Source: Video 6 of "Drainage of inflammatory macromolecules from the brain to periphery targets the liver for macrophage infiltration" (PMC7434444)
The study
The authors microinject bacterial lipopolysaccharide (LPS), an inflammatory stimulus, into the brain of living zebrafish larvae and follow the injected molecules and the immune cells in the rest of the body.

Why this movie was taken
It is a control recording of the injection itself, using a tracer without LPS. A live wild-type larva, 4 days post-fertilization, is seen in left side profile, head towards the top of the frame. A fine glass capillary needle, coming from the right, targets the left brain tectum and delivers dextran (10 kDa) tagged with Alexa 568. There is no transgenic reporter; the bright white signal is the fluorescent dextran. Single panel, all greyscale: brightfield alone before the injection, then epifluorescence overlaid on brightfield, so the background becomes darker. Fluorescence stereomicroscope with a fast sCMOS camera, more than 30 frames per second; the whole movie covers about 5 s of real time. No clock or scale bar is visible in the frames shown.

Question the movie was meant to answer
Where is the injected tracer found during and just after the injection, and how quickly does its distribution change?

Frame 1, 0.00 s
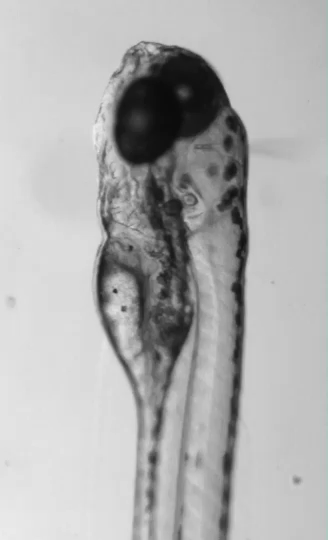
The system is the brain of a living 4-day-old zebrafish larva and the fluid spaces that link it to the rest of the body. The optic tectum, the dorsal midbrain behind the eyes, borders ventricles filled with cerebrospinal fluid, which continue through the hindbrain into the central canal of the spinal cord. Brain capillaries are by this age building a blood-brain barrier, known from other work to tighten over these days, while a beating heart already carries blood around the body within seconds to tens of seconds. A 10 kDa dextran has no known receptor-driven signalling role here, so it should report where injected fluid can go: held in tectal tissue, spread through the ventricles, or out into blood.

The larva is intact, with pigmented eyes, an ear containing a dense otolith behind the tectum, residual yolk ventrally, and segmented trunk muscle flanking the notochord. The needle has come in from the dorsal side, and its fine tip appears to lie in the midbrain just behind the eyes, so the skin and brain covering have probably already been pierced. No tracer can be judged yet, because this frame is brightfield alone; this is the anatomical baseline, and it cannot rule out slight leakage from the tip.

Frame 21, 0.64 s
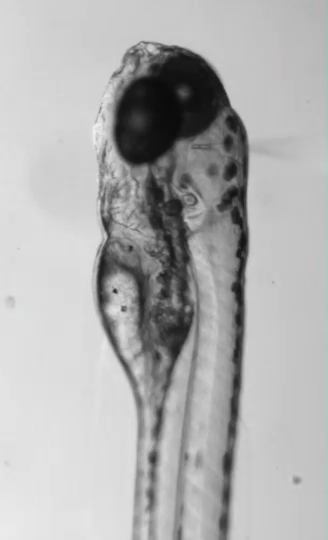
The larva's heart is beating while its brain shows no response yet. Between the gills and the yolk, tissue contrast pulses in a pattern that repeats about every 0.19 s of movie time, while brain, trunk and gut stay still. That is about five beats per second; unanaesthetised 5-7-day larvae beat about three times per second in other work (PMC11413934). The movie may therefore run somewhat faster than real time, so the times here could be lower limits and speeds upper limits. A beating heart means that any dextran reaching blood would be carried round the body.

The tectum and hindbrain keep their outline, with no swelling around the needle tip or of the ventricular region in front of and behind the ear. A large bolus pushed into these confined fluid spaces would probably displace tissue or distend a ventricle, so substantial delivery has probably not begun. The needle tip stays in the midbrain, perhaps a few micrometres deeper, and the body does not twitch; larvae are usually anaesthetised for this procedure. The dextran remains undetectable without fluorescence, so the brain is not proven tracer-free.

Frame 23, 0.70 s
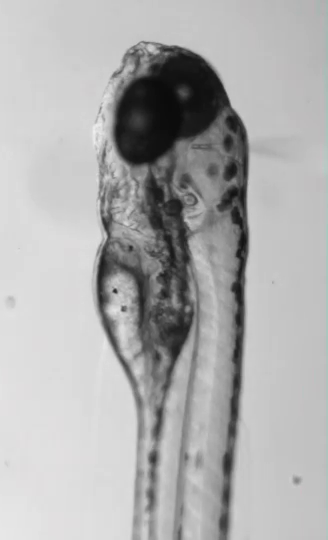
The larva's brain does not visibly change over these 0.06 s. The tectum, hindbrain and ear keep their outlines, and the needle tip stays in the midbrain without advancing, so there is still no sign of fluid displacing tissue or distending a ventricle. The interval covers only about a third of the heart's pulsing cycle, so little change between gills and yolk is expected and does not mean that the heart has paused.

The short interval does give a useful yardstick. A 10 kDa dextran diffusing freely in water would move only several micrometres in this time, and less through packed brain tissue. If tracer later reaches distant ventricles within a few such intervals, bulk flow driven by injection pressure must have carried it. With brightfield alone, the dextran itself remains undetectable.

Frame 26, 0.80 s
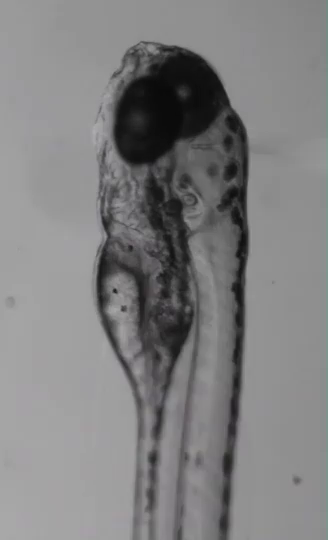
The larva's brain still does not visibly respond: the tectum, hindbrain and ear keep their outlines, the pigment cells over the brain hold their positions, and the open needle tip sits unmoved in the midbrain just behind the eye. The whole scene darkens by about a quarter over this 0.1 s, tissue and surrounding medium alike, which fits the transmitted light being turned down for fluorescence and not any change in the animal.

The dextran may be starting to show, but only in the wide part of the needle outside the head, which turns slightly paler than the medium as the light falls. The fine lumen inside the midbrain, the tectum and the ventricles show no glow. Because the narrow tip holds little dextran and still looks dark, the absence of signal in the brain cannot yet be read as an absence of tracer. With no swelling or tissue displacement either, the main injection has probably not begun.

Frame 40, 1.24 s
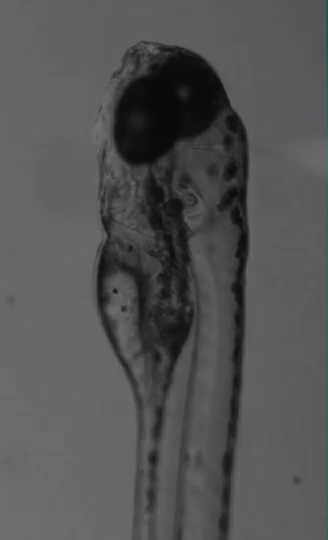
The dextran is now more clearly detectable, but only where it is still held in the needle, and the larva's brain has not visibly received a bolus. As the transmitted light keeps falling, the wide part of the needle outside the head stands out further against the darkening medium, and the fine lumen inside the midbrain begins to look slightly paler than its walls. The wide part probably shows first because it holds a thicker column of dextran than the narrow tip.

This makes the dark tectum more informative than before: no glow spreads from the tip, and none outlines the ventricles, the hindbrain or the trunk vessels. A small or dilute leak could still be hidden by the remaining brightfield. The tectum and ear keep their outlines and the tip stays put, so there is no sign of fluid distending the brain. The tracer is probably loaded and in position, with the pressure pulse still to come.

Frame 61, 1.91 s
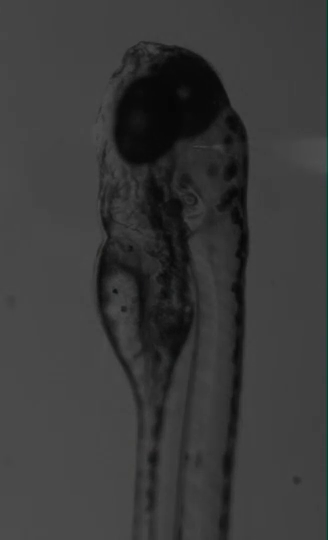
The dextran is still held inside the needle, and the larva's brain has not visibly received it. The lumen within the midbrain now shows as a thin glowing line that tapers to a sharp tip, and the wide part outside the head also stands out. Because the line grows clearer as the transmitted light falls and levels off, it is probably the tracer's own fluorescence and not light refracted by the glass, which strengthens the earlier reading that the needle is loaded.

The tectal tissue around the tip shows no halo, and no glow fills the ventricles, the hindbrain or the trunk vessels. Free diffusion over this 0.67 s could carry a 10 kDa dextran about 10–20 µm, so slight seepage could go unseen, but bulk outflow has probably not begun. The tectum also keeps its shape. This is a better pre-injection baseline than before: a glow spreading beyond the lumen should now be readable as delivery.

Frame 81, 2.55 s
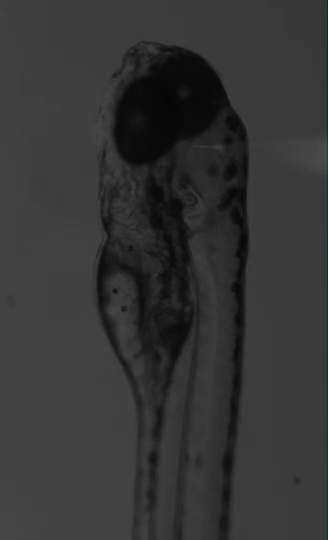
The larva's brain still shows no delivery: the dextran stays in the needle, with no halo growing around the tip in the midbrain and no glow tracing the ventricles, hindbrain, spinal canal or trunk vessels. The lumen's thin bright line keeps essentially the same length and sharp taper. It and the wide part outside the head stand out slightly better only because the surroundings dim a little further, so the transmitted light had not fully levelled off as the last note suggested.

With the open tip resting in tissue for another 0.64 s, the lack of visible spread suggests that passive leakage is small. The fine bore probably resists flow until pressure is applied. The tectum keeps its shape, which fits this reading. One limit is anatomical: the densely pigmented eyes would mask faint tracer in the forebrain behind them, so the hindbrain and its ventricle are the better places to watch for early spread.

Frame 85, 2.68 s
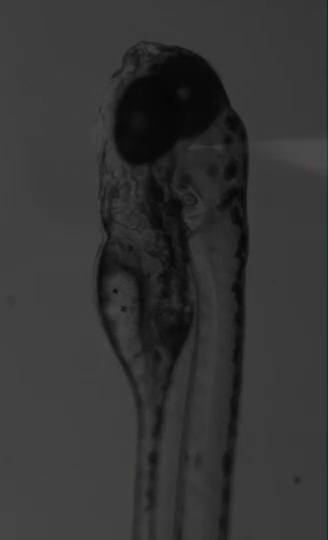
Dextran delivery into the midbrain has probably just begun. The thin glowing line in the tectum kept its sharp taper until the last few hundredths of a second, then its inner end abruptly widened into a small, blunt patch that reaches slightly beyond the former tip. Over the same moment, the glow in the needle outside the head extended along its taper toward the skin. This is probably pressure driving a dextran column forward through the bore and out into the tissue. Diffusion in so short a time would move the tracer only a few micrometres, too little for this change.

A small needle advance or a focus shift from the pressure kick could contribute, but the tip moved far less than the glow in the wide part, so simple advance does not explain both. The tectum keeps its outline, and no tracer is evident in the hindbrain ventricle, spinal canal or trunk vessels, so any dextran released so far appears confined near the tip.

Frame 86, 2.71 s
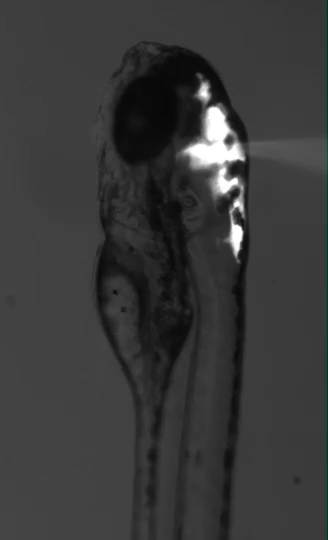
The pressure pulse delivers the dextran, and within about 0.03 s it sweeps through the brain's ventricular system, strengthening the earlier reading that injection had just begun. Tracer that was limited to the needle line now fills a band across the midbrain, extends forward between the eyes toward the forebrain, and runs back past the ear to taper along the dorsal hindbrain. This shape follows the connected brain ventricles, not a sphere expanding from the tip. Several hundred micrometres in one such interval is far beyond diffusion, so injected fluid is probably entering cerebrospinal fluid by bulk flow along low-resistance cavities.

The entrance of the spinal canal is probably already reached: a faint, short spindle lies ventral to the rear of the hindbrain pool, which points toward it with a small spur. Dorsal pigment cells block the glow, so gaps do not mean separate pools, and saturation hides how much dextran is in tectal tissue rather than ventricle. The head is nudged by only about 3 µm, without clear swelling. The heart region and trunk vessels show no clear signal.

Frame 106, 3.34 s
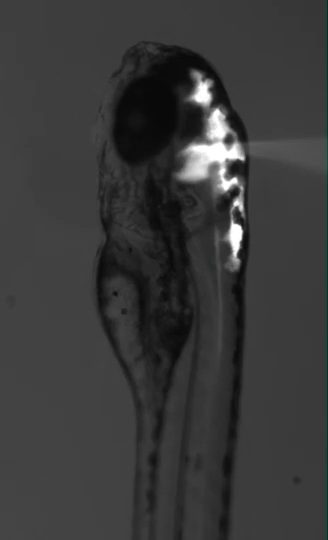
The dextran has now entered the spinal cord's central canal. The faint spindle ventral to the rear of the hindbrain pool brightens and lengthens within about 0.1 s into a thin, straight thread dorsal to the notochord. It grows mainly tailward, and a weaker part reaches a short way forward beneath the hindbrain, so the canal is probably filled through the spur behind the ear. Its tail front covers roughly 300 µm in 0.6 s, fastest at first and then slowing. This is too fast for diffusion and far above the roughly 10 µm/s cited for cilia-driven canal flow in embryos (PMC10617989), so injection pressure is probably pushing cerebrospinal fluid into the canal.

In the brain, tracer first spreads quickly ventrally and backward from the midbrain toward the ear, then nearly stops by about 3.0 s, while the forebrain patch widens and the dorsal hindbrain pool creeps to a blunt end. The pool between eyes and tectum becomes less saturated, which suggests that tracer is diluting or moving on. The ventral patch could be ventricle or infiltrated tissue. The heart region and the large vessels below the notochord show no clear signal, so entry into blood is not yet evident.

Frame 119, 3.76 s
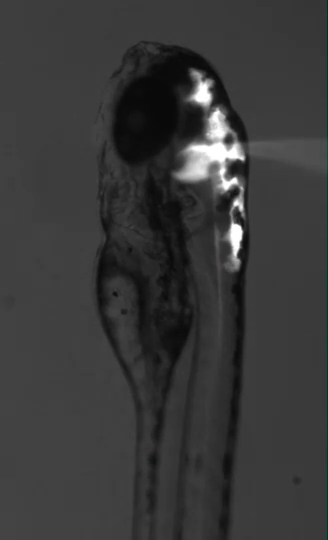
The dextran's rapid redistribution has largely stopped. The brain pools keep nearly the same outlines from forebrain to dorsal hindbrain, and the ventral midbrain patch barely moves and then holds its brightness, so the strong pressure-driven phase has probably ended. The pool between eyes and tectum still fades slightly while its neighbours do not, which hints that some tracer there is diluting or moving on.

The spinal canal's tracer thread stops lengthening. Its tail part dims abruptly for single frames around 3.5 s but mostly recovers by about 3.7 s, so this is image flicker more than loss of tracer; the part just behind the ear becomes slightly brighter. The front therefore seems to stall as the driving pressure falls, without clear recoil. Ciliary flow, known from other work to run in both directions within the canal, could help later mixing, but no reverse stream is resolved here.

No clear signal appears in the heart region or large trunk vessels, so dextran entry into blood remains undetected about 1 s after delivery.

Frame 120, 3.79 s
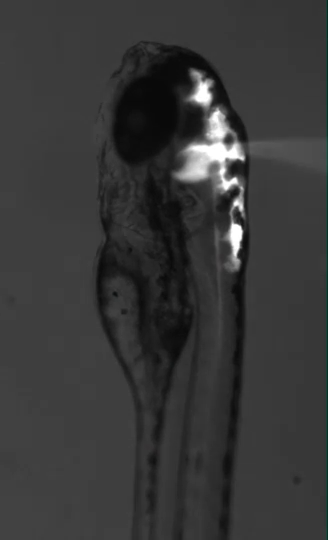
The larva's fluid spaces do not visibly change over these 0.03 s: the dextran pools keep their outlines from forebrain to dorsal hindbrain, the ventral midbrain patch holds its edge, and the faint spinal canal thread neither lengthens nor retracts. An equally short interval was enough for tracer to sweep through the ventricles when the pressure pulse arrived, so this stillness supports the reading that strong bulk flow has ended. It does not mean that transport has stopped. Cilia-driven flow at roughly 10 µm/s, as reported in other work, would move tracer less than 1 µm in this time, and diffusion would add only a few micrometres.

The yolk and the gut region behind it show no tracer glow. They darken slightly together with the surrounding medium, as expected if the transmitted light is being lowered again. Dextran entry into blood therefore remains undetected, though a small, diluted amount could be hidden by the remaining light.

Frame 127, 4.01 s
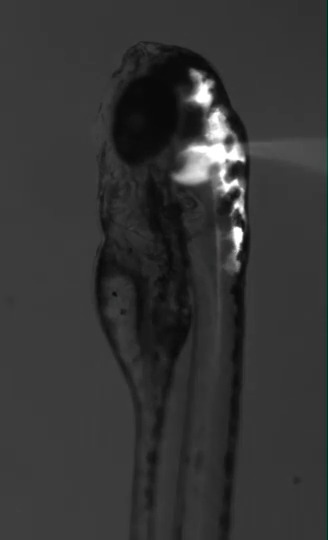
The brain's fluid spaces hold the dextran almost where the pulse left it, so the slow phase after injection continues. The pools from forebrain to hindbrain keep their shapes, and the ventral midbrain patch has no clear new growth; its edge shifts only slightly in the last frame, so this is not convincing spread. The hindbrain pool looks dimmer and more diffuse only in that last frame, having been steady just before, so this is image flicker and not mixing. The pool between eyes and tectum loses a little brightness, while the ventral patch does not despite the falling transmitted light, so slow dilution or outflow there remains possible.

The spinal canal keeps its faint thread behind the ear, without marked lengthening or retraction, so much of the dextran pushed into the canal has stayed there. The heart region, yolk surface and large trunk vessels show no clear tracer, so about 1.3 s after delivery, entry into blood remains undetected.

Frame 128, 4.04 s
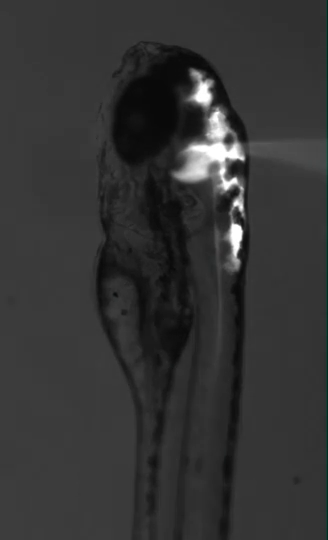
The larva's brain and spinal fluid spaces do not visibly redistribute the dextran over these 0.03 s. The pools keep their outlines from forebrain to hindbrain, the ventral midbrain patch does not advance toward the ear, and the canal thread behind the ear neither lengthens nor retracts. With the strong pressure-driven flow over, diffusion and ciliary flow would move tracer only a few micrometres in this time, so the stillness is expected and does not show that mixing has stopped.

The rear of the hindbrain pool regains its brightness and sharp outline at once, too fast for tracer to have left and returned, which confirms that its momentary dimming was not mixing. Changes between gills and yolk over so short a time cannot be used to time the heart. No tracer is evident in the heart region or large trunk vessels, so entry into blood remains undetected.

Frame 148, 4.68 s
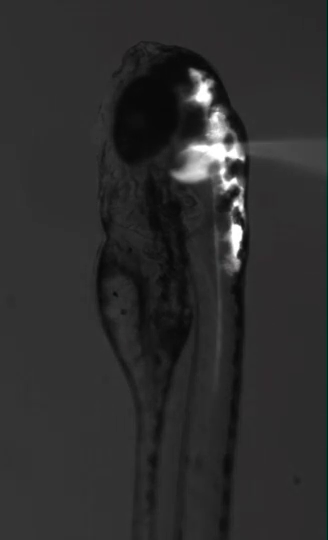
The spinal canal is moving dextran tailward again: its tracer thread becomes clearer well into the trunk, and its detectable tail end advances by roughly 90 µm, mainly after about 4.3 s. The tail part gains signal over the surrounding tissue while the part just behind the ear loses a little. Falling transmitted light makes the thread easier to see, but it would not shift signal from the near end to the far end, so tracer is probably being carried along the canal. This is too fast for diffusion or the roughly 10 µm/s ciliary flow alone if it is a true advancing front. Residual pressure or a small fluid shift could drive it.

The brain pools keep their outlines from forebrain to hindbrain, and the ventral midbrain patch shows no growth and keeps its brightness, so rapid spread within the brain has ended. The pool between eyes and tectum keeps fading slowly, which fits local dilution or outflow better than general bleaching. The heart region and large trunk vessels still show no clear tracer about 2 s after delivery, which leaves slower or dilute entry into blood possible.

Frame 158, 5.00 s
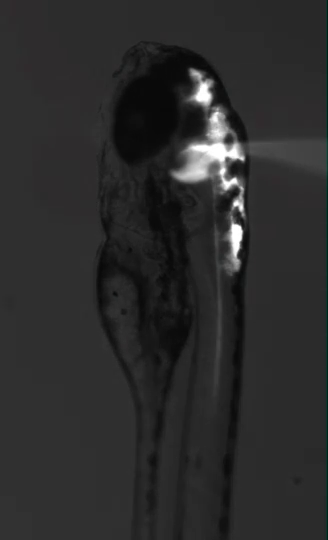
The spinal canal is still the compartment changing most clearly: its dextran thread becomes more distinct through the anterior trunk, and its faint tail end can be followed slightly farther, perhaps a few tens of micrometres. The thread brightens there while the surrounding trunk darkens, which falling transmitted light alone would not do, and the part just behind the ear dims slightly. Tracer already in the canal is therefore probably redistributing tailward, driven by residual pressure or small cerebrospinal fluid shifts; fresh supply from the hindbrain is possible but not shown. The diffuse end does not give a reliable front speed.

The brain pools keep their outlines from forebrain to hindbrain, and the ventral midbrain patch holds its edge and brightness, so the distribution set by the pressure pulse persists apart from slow fading of the pool between eyes and tectum. The heart region and large trunk vessels show no clear tracer about 2.3 s after delivery. The movie therefore shows ventricular filling within tens of milliseconds of movie time and canal entry within about a tenth of a second, but it ends too early to exclude later or dilute passage into blood.

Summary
The zebrafish brain surrounds connected ventricles of cerebrospinal fluid that lead into the spinal central canal. Fluid forced into the tectum can therefore travel far without crossing cells. From 0 to about 2.6 s the heart visibly beats, but the dextran shows no spread into the brain. Early brightfield could not reveal it; by 1.9 s it glows in the needle lumen, with no halo around the tip. At about 2.68 s the glow widens at the tip, and by 2.71 s it occupies a ventricle-like pattern from forebrain to dorsal hindbrain, with a faint spot at the probable canal entrance. This is too fast for diffusion, so injection pressure probably drove bulk flow.

The forebrain and ventral midbrain patches then enlarge, and rapid brain spread largely stops by about 3.0 s. The pool between them keeps fading to the end. The canal thread lengthens roughly 300 µm tailward by 3.34 s, stalls until about 4.2 s, then extends and brightens in its tail part by 5.00 s while its near part dims slightly. Brain outlines change little, and no tracer is evident in heart or trunk vessels.

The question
The movie answers this partly. It is clear about order and speed: tracer confined to the needle and tip at 2.68 s spans midbrain, forebrain and hindbrain at 2.71 s and lengthens in the canal by about 2.8 s, so injection into the tectum does not stay local. Slower extension along the canal follows over two seconds, while the brain pools nearly hold their shape.

Exact times are less certain. The heart pulses about five times per second of movie time, against about three per second reported for 5-7-day larvae (PMC11413934), so the movie may run faster than real time. The flow would still far outpace diffusion. Side view, saturation and pigment prevent separation of ventricle from infiltrated tissue. Blood entry is not detected about 2.3 s after delivery, but dilute or later entry remains possible. One control larva cannot show how LPS would behave.

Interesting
1. The trunk thread begins as a short spindle at a spur from the rear of the hindbrain pool, then grows tailward and, more weakly, forward beneath the hindbrain. This suggests that the hindbrain ventricle feeds the canal there. A similarly placed thread is labelled spinal canal in the study's recording of injected LPS. Confidence is fairly high for canal, lower for the forward part. A vascular reporter with fast light-sheet imaging would exclude a vessel.

2. The ventral midbrain patch grows into a rounded mass, mostly between 2.71 and about 3.0 s, then holds its edge and brightness. It could be a ventral ventricle, or tissue split or infiltrated by pressure. Confidence is low. Optical sections with a neuronal membrane label, across several pressures and volumes, would test this.

3. The canal thread fills in two steps, with a late tailward shift when brain pools are almost still. In the LPS recording a similar thread becomes clear only over many minutes, so canal filling probably depends on how the fluid is injected, although tracer and larva also differ. Confidence is low to moderate. Fluorescence-only recording, with needle pressure released early and in cilia mutants, could distinguish the causes.

